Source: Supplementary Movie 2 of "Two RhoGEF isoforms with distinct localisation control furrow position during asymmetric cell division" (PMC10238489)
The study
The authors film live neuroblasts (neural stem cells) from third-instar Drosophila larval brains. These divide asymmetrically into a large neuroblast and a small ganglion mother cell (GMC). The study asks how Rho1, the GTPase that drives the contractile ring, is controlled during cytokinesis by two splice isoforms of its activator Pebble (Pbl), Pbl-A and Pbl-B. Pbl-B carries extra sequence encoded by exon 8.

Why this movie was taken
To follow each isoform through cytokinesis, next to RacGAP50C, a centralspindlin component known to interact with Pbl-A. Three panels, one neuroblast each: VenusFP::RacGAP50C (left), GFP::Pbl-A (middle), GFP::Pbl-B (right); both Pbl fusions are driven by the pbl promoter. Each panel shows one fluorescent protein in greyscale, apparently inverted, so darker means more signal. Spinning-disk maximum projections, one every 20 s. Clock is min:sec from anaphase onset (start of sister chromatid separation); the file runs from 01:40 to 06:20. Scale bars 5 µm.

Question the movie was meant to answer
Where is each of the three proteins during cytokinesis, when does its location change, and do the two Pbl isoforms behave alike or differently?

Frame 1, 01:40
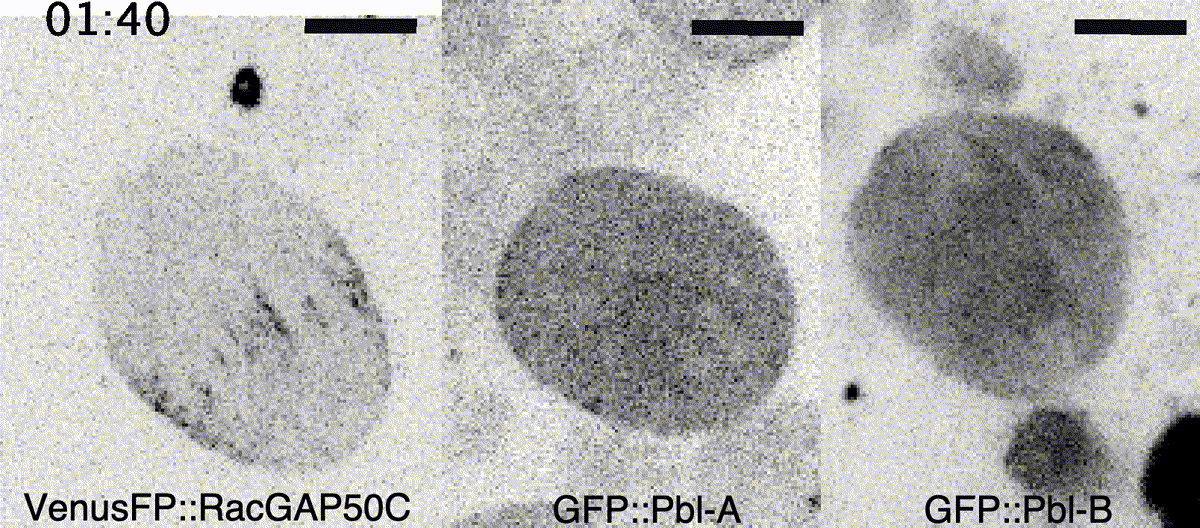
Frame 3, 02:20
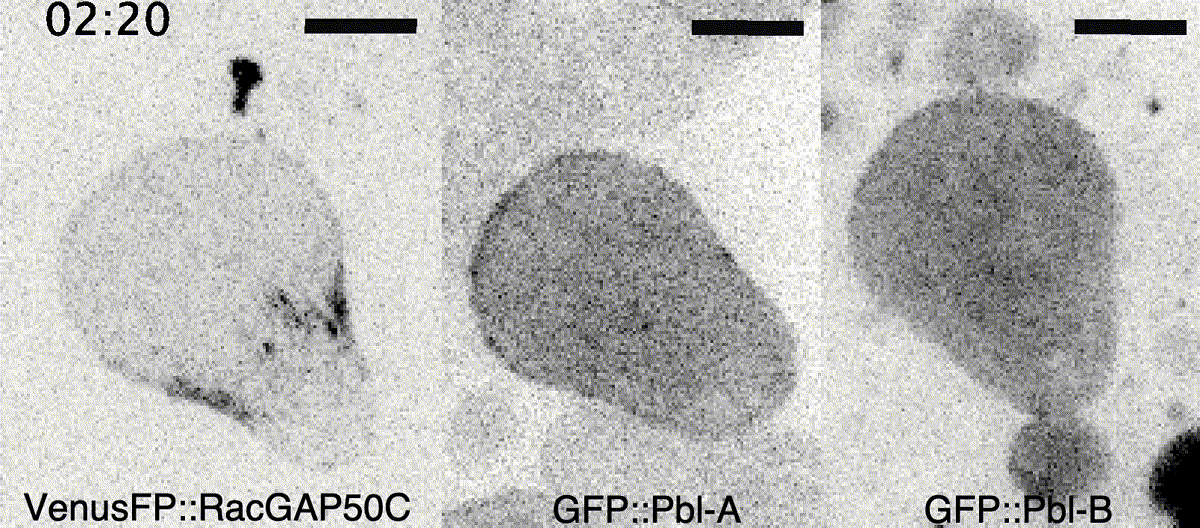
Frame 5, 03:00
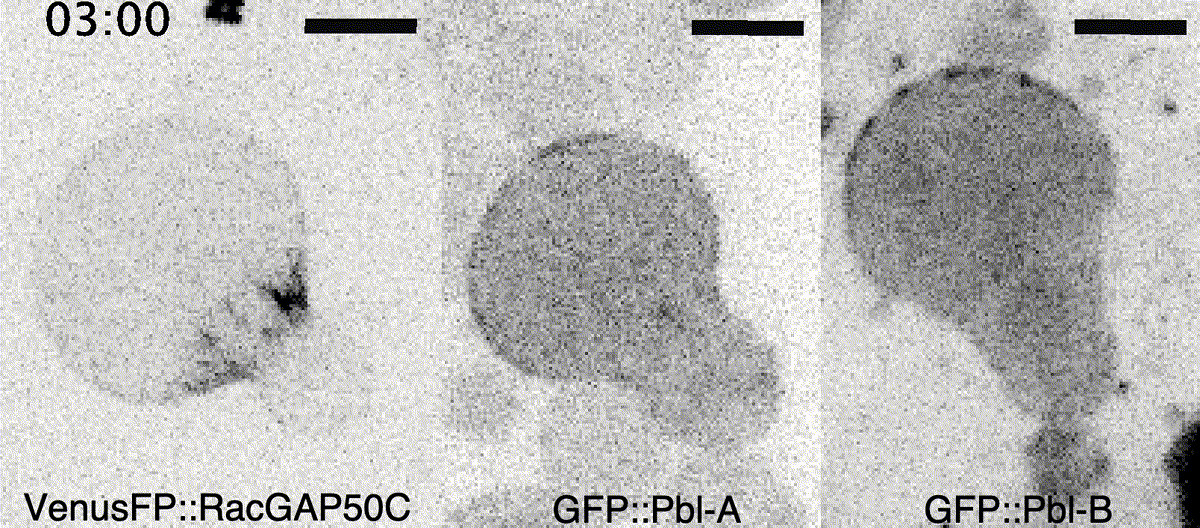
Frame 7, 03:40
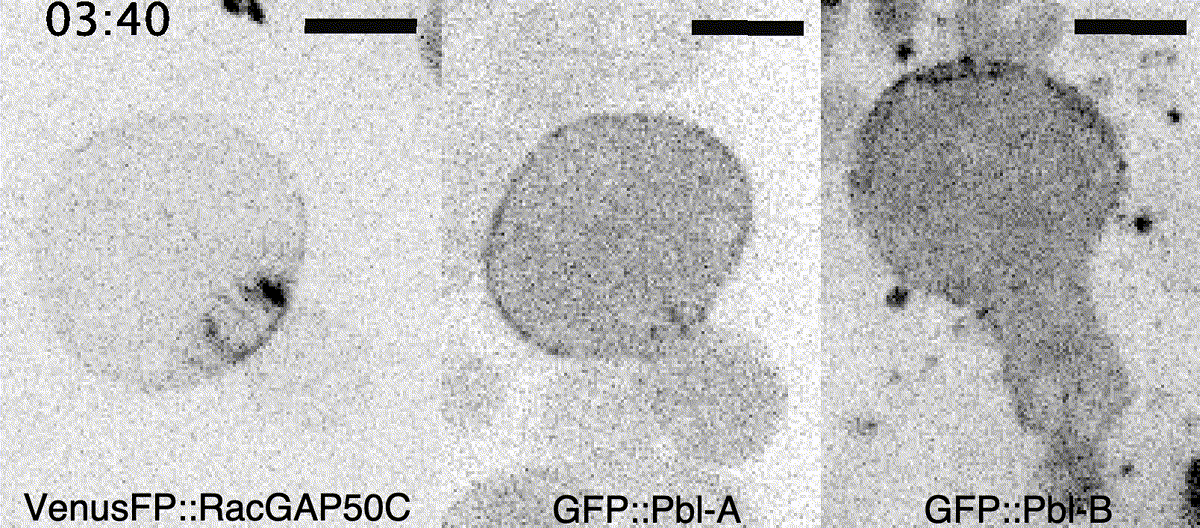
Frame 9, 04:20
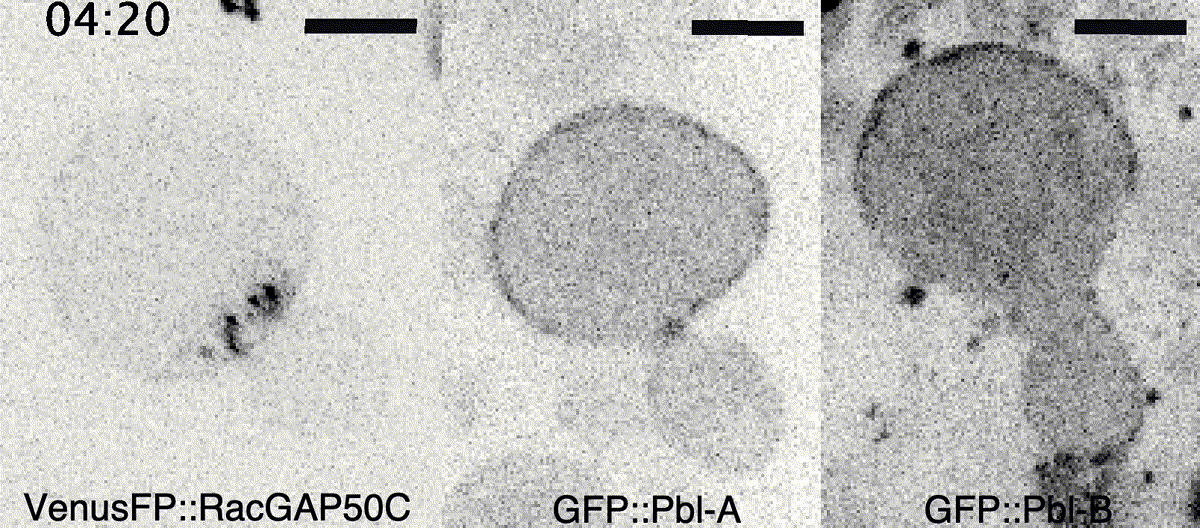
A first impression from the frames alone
Neighbouring cells hint that the nuclear difference between isoforms is a steady state, not only a timing difference at exit. Frames: Pbl-B enters both probable daughter nuclei from 04:40 to 05:20, and very dense bodies at the edges of that panel (beside the GMC early, beyond the neuroblast late) could be neighbouring interphase nuclei. In the Pbl-A panel, the neuroblast and GMC show no nuclear signal up to 06:00, and visible neighbours are pale and even with no dense nucleus. Known: Pbl and Ect2 are usually described as nuclear in interphase. Inference: Pbl-A may be largely kept out of nuclei, or imported late, so exon 8 might supply or expose an import signal. That would leave Pbl-A available to the cortex when Pbl-B is sequestered. The neighbours are not identified, and contrast differs between panels.

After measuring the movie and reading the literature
Two Pebble isoforms differ in nuclear level
As a fly neural stem cell finishes dividing, one form of the regulator Pebble packs into the new nuclei while the other shows no visible build-up there, and the source paper already reports this difference and says it continues between divisions, with the second form also present in nuclei.

The test that would settle this, following both isoforms into interphase with a nuclear marker, cannot be run here: the movie ends at 06:20, and the last Pbl-A panel nearly repeats the one before, so Pbl-A stops at 06:00.

Pebble switches on Rho1 in division and is afterwards taken into nuclei. The first reader proposed that the isoforms differ lastingly in nuclear level, with neighbouring cells as the hint.

In the dividing cells the contrast is real, with one cell per isoform. Both Pbl-B daughters (2 of 2) gain dense nuclei. In the same scan, the neuroblast's nuclear excess rises from 0.16 at 04:20 to 0.41 at 04:40, 1.70 at 05:00 and 2.42 at 05:20, while Pbl-A stays at 0.08-0.14. The GMC follows by 05:20-05:40. Neither Pbl-A daughter (0 of 2) shows a dense nucleus. Test nuclei of 0.1 added to the Pbl-A projection were recovered, but this does not prove that a faint rise in one plane would survive projection. Clipping hides the true Pbl-B peak.

The neighbours are mixed. Two of four bodies in the Pbl-B panel are dense, both cut by the frame; the other two are near the brightness of mitotic cytoplasm. Pbl-A neighbours are pale and even. Without markers, neither nuclei nor cycle stages are known. This evidence cannot carry a steady-state claim.

The paper makes that claim itself. It describes Pbl-A in nucleus and membrane, and Pbl-B strictly nuclear, in interphase. Fig. 3h gives nuclear enrichment at the end of ingression of about 0.4 for Pbl-A (14 cells) and 7 for Pbl-B (19 cells), as I read the plot. All Pbl-A values are positive, and one reaches the lowest Pbl-B values. So Pbl-A is not kept out; the movie understates it, as a reviewer noticed. The interphase statement is in words, not plotted, so I put the lasting difference at about 80% and pure delay at 13%.

Cause is untested. Both isoforms are drawn with one shared NLS. The nearest other paper I opened, PMC5569077, showed that mutating the Pbl NLS keeps Pbl mainly cytoplasmic and prolongs cortical myosin, without comparing isoforms. The authors say RacGAP50C depletion does not speed Pbl-A entry, which speaks against midzone binding as the brake. They already propose that exon 8 promotes nuclear entry. Only the mechanism and interphase quantities remain open. Of the other movies, the one opened carries myosin and cannot test this. Score: ordinary, already in the source.

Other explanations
1. Pure timing: Pbl-A later fills nuclei to the Pbl-B level. About 13%. For: the movie stops early and interphase levels are not plotted. Against: the interphase wording and the faint signal at 7:00.
2. Display, contrast or projection artefact. About 4% as the whole explanation. It does explain why the paper's roughly 0.4 Pbl-A enrichment is not seen here. It cannot create the Pbl-B contrast, which is measured within one cell.
3. Genotype: the filmed Pbl-B cell is pbl2/pbl3, the Pbl-A line is listed without a pbl mutation. About 3%. The paper plots both backgrounds and calls Pbl-B similar; I could not count the dark and light dots.
4. RacGAP50C binding holds Pbl-A out of the nucleus. A mechanism, not an alternative to the pattern. Disfavoured: authors state that RacGAP50C RNAi did not accelerate nuclear Pbl-A (Fig. 5a legend n=11 cells, nuclear timing not plotted).
5. The dense edge bodies are not nuclei. Untested, no marker. Size and saturation resemble the daughter nuclei, and similar dark neighbours appear in Fig. 3f and in the review-file image beside paler ones. Nuclei about 80% likely by inference; their cell cycle stage is unknown.

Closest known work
PMC10238489 (opened; the source): the same isoform difference, quantified at end of ingression (n=14 and 19) and stated for interphase. Left over: interphase quantities, full-cycle timing, and how exon 8 acts.
PMC5569077 (opened in part; nearest other paper): states that Pbl accumulates in the nucleus at telophase and stays there in interphase; Pbl-FL is nuclear in interphase neuroblasts; mutating the NLS makes Pbl mainly cytoplasmic with a faint nuclear signal and prolongs cortical myosin. Same sequestration idea; isoforms not compared.
PMC7049692 (opened, searched passages): ECT2 exon 5 isoform in doxorubicin resistance; passages read give no localisation, so the 'strictly nuclear' human analogy rests on the source's Discussion.
Abstract openings only: PMC5924756 (paclitaxel-regulated splicing), PMC5177604 (ECT2 membrane association), PMC12404997 (cytoplasmic Ect2 pool in interphase).

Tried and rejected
Scan values in frames 1-6 and the first Pbl-A GMC scan touched cell edges and gave false highs (up to 0.55 and 1.27); not used. The brightest-point Pbl-B measure reads 0.39 at frame 9 before a nucleus is visible, so it cannot time onset; onset comes from the scan (0.16 to 0.41 at 04:40). The automatic Pbl-B GMC maximum before frame 13 picks up the neighbour below or the label, so GMC timing is by eye. Neighbours could not be identified: edge bodies are cut and one lies partly under the label. A strict difference test missed the repeated Pbl-A frame; correlation found it.

